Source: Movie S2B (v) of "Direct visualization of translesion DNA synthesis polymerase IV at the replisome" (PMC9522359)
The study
The authors rebuild the E. coli replisome from purified proteins, with no cells, and test what the translesion polymerase Pol IV does to DNA replication. Circular DNA templates are tethered by a tail to the glass of a flow cell. Replisomes assemble and idle with one nucleotide missing; unbound proteins are washed out, then a mix with all nucleotides but no Pol IV starts replication.

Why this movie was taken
It is one of a series of single molecules at 0 to 300 nM Pol IV in the assembly step; this one should be 300 nM. One greyscale TIRF channel shows double-stranded DNA stained with SYTOX Orange; Pol IV is unlabelled. Buffer flow stretches the DNA, and the circular template appears as a bright spot. The printed clock runs from 0.0 to 359.1, taken as seconds. Scale bar 5 µm, equal to 17.5 kb of double-stranded DNA.

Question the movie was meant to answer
When replisomes are assembled with Pol IV, how does the length of an individual DNA molecule behave over time?

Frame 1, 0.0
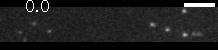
Each compact spot here is probably a tethered circular template, condensed enough to bind many SYTOX Orange molecules. In a working E. coli replisome, DnaB helicase unwinds the circle while Pol III, held on by the β clamp, copies the leading strand around it. The displaced strand spools out as a tail, and primase, SSB and further Pol III cycles turn it into double-stranded DNA through Okazaki fragments. Flow stretches this product between the glass and the circle, so coupled synthesis should appear as a lengthening line with the circle's bright spot moving downstream. Single-stranded DNA would stain poorly, so a stalled lagging strand could hide real unwinding.

Pol IV also binds the β clamp, so Pol IV present during assembly could compete with Pol III or be retained by the complex. With free protein washed out, the movie probes what those preassembled replisomes do: start, pause, slow or stop.

At clock 0.0 most molecules show no long product: they are isolated spots of unequal brightness, and the central close-up contains no detectable stained DNA. One spot has a faint streak beside it, under 2 µm or roughly 6 kb, which may be early product or another DNA. A single frame cannot show whether any replisome is active.

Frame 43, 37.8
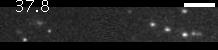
One template now behaves like an active replisome: its DNA spot, in the upper part of the left-hand group, travels downstream by about 1 µm while its neighbours stay put, which argues against stage drift. A faint tail trails behind it in places, as expected if DnaB and a polymerase are turning the circle and spooling out a tail that becomes double-stranded. If all the movement is new duplex, that is roughly 3.3 kb in 37.8 s, or about 90 bp/s. The advance is gradual, with no clear long pause, though small steps are lost in the spot's jitter.

Other studies report several hundred bp/s for E. coli replisomes, so this one is slow, perhaps because retained Pol IV takes turns with Pol III at the clamp. Slow lagging-strand completion or incomplete stretching could also shorten the visible tail.

The other bright templates have not lengthened. Neither has the streak noted earlier, so it is less likely to be growing product.

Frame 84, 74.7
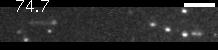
The active replisome is now making DNA faster. Its circular template moves about 2.2 µm further downstream while the upstream end of its tail stays put, as expected for DNA growing from a fixed tether. That is about 8 kb in 37 s, or roughly 210 bp/s, more than twice the earlier estimate. The gain is not even: about 240 bp/s until 69 s, then only about 50 bp/s to 74.7, so the replisome is easing and may be starting a short pause.

The tail is now a nearly continuous stained line to the circle, so lagging-strand synthesis is converting much of the displaced strand to duplex. All the DNA spots brightened together near 38-41 s, which makes the tail easier to see. Its transient patchiness could reflect unfilled single-stranded gaps or just dim, fluctuating DNA.

The earlier pace of 80-90 bp/s was a steady creep from soon after the start, rather than a long wait followed by normal synthesis. It could be truly slow copying, or a short product that flow stretches poorly; Pol IV cannot be read from it. If Pol IV was retained, it has not blocked this complex. Most other templates remain unextended; one in the same group may have crept about 0.2 µm, too little to call synthesis.

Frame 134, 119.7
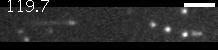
The replisome nearly pauses, bursts ahead, then settles to a moderate pace. The easing seen at the end of the last interval continues to about 78 s, giving some 9 s at roughly 75 bp/s. Between 78 and 86 s the circular template then travels about 1.1 µm, adding some 4 kb at close to 500 bp/s, and from 86 to 116 s it advances more evenly at about 160 bp/s. Overall it moves 2.9 µm while the tail's upstream end stays near its tether, so it adds about 10 kb in 45 s, or roughly 225 bp/s on average. The product is now about 6.8 µm, or 24 kb.

DnaB and a leading-strand polymerase are evidently still working together on the circle, but not at one fixed speed. Exchange of the polymerase on the clamp could give such a slow-then-fast step; so could a change in helicase speed, or gaps filling quickly and letting the tail stretch. The stained line lengthens with the circle, so lagging-strand synthesis broadly keeps pace; at typical E. coli fragment sizes of 1-2 kb, that is about 5-10 more Okazaki fragments. Unlabelled Pol IV cannot be placed in any of these phases.

The other templates stay unextended. One below the growing DNA fades at the end, but neighbouring spots also blur then, so focus may explain it.

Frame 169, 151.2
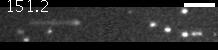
The active replisome has slowed sharply and may be pausing. Its circular template advances only about 0.7 µm, or 2.5 kb, averaging roughly 80 bp/s against about 225 bp/s before. Nearly all the gain comes before about clock 135, at about 160 bp/s, the pace it held after its burst; over the next 16 s the circle wavers by about 0.3 µm with no net advance. At the pace just before, it should have added about 0.7 µm in that time.

The product, now about 7.5 µm or 26 kb, remains tethered and joined to its circle, so the DNA has not broken. A retained Pol IV holding the clamp could produce such a pause, but so could loss or exchange of Pol III, or of DnaB, which would be more likely to end synthesis. Unwinding with delayed lagging-strand filling could also hide progress. Only resumption would establish a pause.

The spot that faded below the tail is visible again, supporting focus as the cause. The tail brightens at the very end, but every spot and the background step up with it near 150-151, so this is a change in illumination or detection and not gap filling. Other templates remain unextended.

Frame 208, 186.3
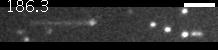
The replisome was paused, not finished: its circular template resumes travel and ends about 2.6 µm further downstream, adding roughly 9 kb. The stall begun near clock 135 lasts until about 156.6, some 20 s. Slow, uneven progress follows to 174.6, averaging about 120 bp/s, then a burst of about 1.75 µm by 186.3, or roughly 520 bp/s. Having earlier averaged about 225 bp/s, this one complex evidently changes speed.

Because synthesis continued after free protein was washed out, DnaB was probably retained throughout. A clamp-bound Pol IV giving way to Pol III would fit slow-then-fast synthesis, but Pol IV is unlabelled, and slowed helicase is possible. Rapid filling of accumulated lagging-strand gaps could also exaggerate the burst, since duplex extends better under flow than SSB-coated DNA.

The product reaches about 10 µm, or 36 kb, still tethered. Its tail looks fainter, but a nearby spot dims too, so focus may contribute. Other templates remain unextended.

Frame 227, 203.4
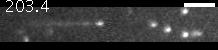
The replisome goes on copying after its burst, at a pace closer to its earlier average. Its circular template moves another 1.2 µm downstream, adding about 4.3 kb in 17.1 s, or roughly 250 bp/s. The first 12 s average about 190 bp/s; the circle then gains some 0.6 µm in the last 5.4 s, near 400 bp/s, but that step is only about twice the jitter. The preceding burst was therefore not a lasting switch to fast synthesis, which weakens a simple picture of Pol IV handing over once to Pol III. Brief polymerase exchanges or intermittent gap filling could explain the unevenness.

The product is now about 11 µm, or 39-40 kb. Late on, stain is weak just behind the circle, where the newest lagging strand may be unfilled, but the upstream tail and nearby spots also dim, so defocus or DNA motion could explain it. The other templates remain unextended.

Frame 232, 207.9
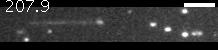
The replisome shows no measurable net synthesis over these 4.5 s, but this is too short to call a second pause. Its circular template wavers by about 0.3 µm and ends where it began. At the earlier average of about 225 bp/s it would have added only 1 kb, or 0.3 µm, which would be lost in that jitter. The apparent jump just before 203.4 is at least not lost, so it was probably real synthesis or gap filling rather than a momentary stretch.

From 207.0 the tethered spots sharpen together, so focus has returned. The tail can now be followed from near its tether to the circle, about 11.3 µm or 40 kb. The weak stretch just behind the circle is still there with focus restored: about 1 µm upstream of it, stain falls to roughly half that of the neighbouring tail. That supports an unfilled stretch of lagging strand, since SSB-coated single strands bind the dye poorly, though a thin spot in a moving DNA could look similar over so few frames.

The circle has brightened relative to the small unextended spot below the tail since the start, so more duplex probably now lies coiled at or near the DNA's free end, where flow stretches it least.

The streak beside the bright template now resolves into two spots, further evidence against growing product. Other templates remain unextended.

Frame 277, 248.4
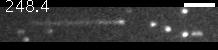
The replisome nearly stalls, makes its longest fast run so far, then stops again. From 203.4 to about 219 its circular template creeps only about 0.25 µm, near 55 bp/s, so the flat stretch noted earlier was probably a real second pause of about 15 s. Between 220 and 240 the circle travels about 3 µm, adding 10-11 kb at roughly 510 bp/s. From 240 to 248.4 it gains nothing beyond its jitter, leaving about 14.5 µm, or 51 kb, still tethered.

The run is within the 430 ± 130 bp/s reported for reconstituted E. coli replisomes on rolling circles (PMC13276069), so this complex is not permanently slow; pauses and slower phases lower its average. Pol IV alone extends at only about 5 nt/s (PMC5643309), so Pol IV at the leading-strand end would look like a stall, but helicase pausing would look the same.

The weakly stained stretch stays about 10 µm from the tether while the circle moves away from it, as expected for a lagging-strand gap left behind in the product. Beyond it the newest duplex stains more strongly than the older tail, so filling otherwise keeps up; low tension near the free end or uneven illumination could add to that brightness. Other templates remain unextended.

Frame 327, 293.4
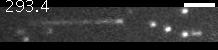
The replisome has stopped making measurable DNA. Its circular template stays within about 0.3 µm of its earlier position throughout these 45 s, with no net advance, whereas the earlier average of about 225 bp/s would have added 10 kb, or 2.9 µm. Counted from the end of the fast run near 240, this stall has lasted over 50 s, more than twice the roughly 20 s pause.

The product, about 14.5 µm or 51 kb, stays tethered and joined to its circle, so breakage is not the cause. Loss of DnaB could end synthesis, if the start mix cannot reload it. Loss of Pol III, or a retained Pol IV occupying the clamp, could instead give a reversible arrest. Unlabelled proteins and the earlier recoveries leave both possible. Unwinding without lagging-strand filling could also hide progress.

The weakly stained stretch left in the tail at the second pause persists, so if it is a lagging-strand gap it is not being filled quickly. The circle and the upstream tail brighten and fade without steady change, probably from DNA motion or focus. Other templates remain unextended.

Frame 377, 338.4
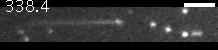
The replisome remains arrested, and the arrest now looks more like termination than another pause. Its circular template wavers by about 0.3-0.4 µm and gains nothing over these 45 s; from about 320 it even sits some 0.2 µm nearer the tether. The stall has lasted nearly 100 s, almost five times the roughly 20 s pause it recovered from; its earlier average would have added about 20 kb.

Hidden unwinding is now less likely. Sustained DnaB activity without lagging-strand synthesis should put a growing, poorly stained stretch behind the circle, yet stain still reaches it. The one weak stretch lies farther upstream and grows shallower, perhaps by slow filling or by blurring as the DNA moves. Helicase and polymerase have therefore probably both stopped. Loss of DnaB would explain a lasting stop, but DnaB preloaded on idle forked DNA stays about 30 min elsewhere (PMC8266626), so loss within minutes would be early. Loss of Pol III, a damaged template or a retained Pol IV holding the clamp remain possible, and nothing here separates them.

The duplex, about 50 kb, remains tethered and unbroken, and the other templates remain unextended.

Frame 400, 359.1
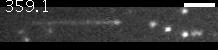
The replisome ends the movie still arrested, and its product shortens slightly. The circular template steps back toward the tether around 342-347 and stays there, about 0.3-0.4 µm short of its place at the start of this interval and about 0.5-0.6 µm short of the earlier plateau. The other tethered DNA does not shift, so this is not stage drift. A replisome does not retract its product like this; weaker flow or slack in the DNA is more likely. The stall now spans nearly 120 s, in which the earlier average would have added about 25 kb, so termination remains likelier than a pause, though recovery after recording cannot be excluded.

The tail stays joined to its circle, with about 49 kb of apparent duplex. Each Okazaki fragment needs a clamp, so dozens of fragments imply that the start mix probably supplied clamps; only Pol IV is stated to be absent from it. Whether it could also have replaced a lost DnaB or Pol III is unknown.

Overall, this molecule grew in runs and pauses for about 240 s, averaging near 200 bp/s, then stopped, while the other templates never extended. Attributing that to Pol IV requires comparison across the concentration series.

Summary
In a working E. coli replisome, DnaB unwinds the circular template while Pol III, held by the β clamp, copies the leading strand. The displaced strand becomes duplex through Okazaki fragments, so flow draws out a stained tail between the glass and the circle. One molecule here did this. Its circle crept at about 80 bp/s for the first 32 s, then ran at about 215 bp/s, slowed near 69–78, burst at about 500 bp/s to 86, and reached about 6.8 µm of product (24 kb) at 119.7. It stalled for about 20 s near 135–157, then resumed with another burst, reaching about 11 µm (39–40 kb) at 203.4. After a second near-stall of about 15 s, it ran at roughly 510 bp/s from 220 to 240 and reached about 14.5 µm (51 kb). It then made no measurable DNA for the last 120 s, though its tail stayed tethered and joined to the circle. Stain followed the circle, so lagging-strand synthesis broadly kept pace, but one weakly stained stretch left at the second pause persisted. The other templates never visibly extended, and what stopped this replisome remains unknown.

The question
The movie answers the descriptive question clearly for one molecule: its DNA lengthened in runs and pauses, at about 200 bp/s overall, then stayed on a plateau near 50 kb. Frames 0.0, 119.7, 203.4 and 248.4 show the growth, and 248.4 against 359.1 shows the plateau. The retreat of about 0.5 µm at the end exceeds the circle's jitter but is more likely slack DNA or weaker flow than lost product. The notes at 151.2, 186.3 and 248.4 support the pauses, though the shorter one is less secure. The movie does not show what Pol IV did: Pol IV is unlabelled and its concentration here is inferred. The study's single molecule without Pol IV also changed speed, with a fastest phase near 800 bp/s, and also reached a plateau, so neither feature by itself marks Pol IV; many molecules per concentration are needed.

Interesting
1. One replisome synthesised at different speeds, about 160–215 bp/s for long stretches and about 500 bp/s in three bursts, each following a slow phase. Reversible polymerase exchange could cause this, as could changes in DnaB or rapid gap filling. I am fairly sure of the speed changes, but the cause is a guess. Labelled Pol III and Pol IV, tracked with the DNA, would test it.

2. Synthesis stopped directly at the end of the longest fast run. This could be chance, loss of Pol III or DnaB, or an obstacle such as template damage. I am confident of the arrest, but not of its link to speed. Labelled DnaB, or adding fresh DnaB with its loader or fresh Pol III, could show what was missing; many molecules would show whether fast runs precede arrests.

3. A weakly stained stretch appeared about 1 µm behind the circle near 203, where the replisome paused, and stayed at that place in the tail after the circle moved on, fading only late. An unfilled lagging-strand gap would do this, and sporadic SSB-coated gaps are reported for rolling-circle products made without rNTPs (PMC13276069). I favour a gap, with moderate confidence; the molecule without Pol IV keeps two similar stretches, so Pol IV need not cause it. Labelled SSB would test it.

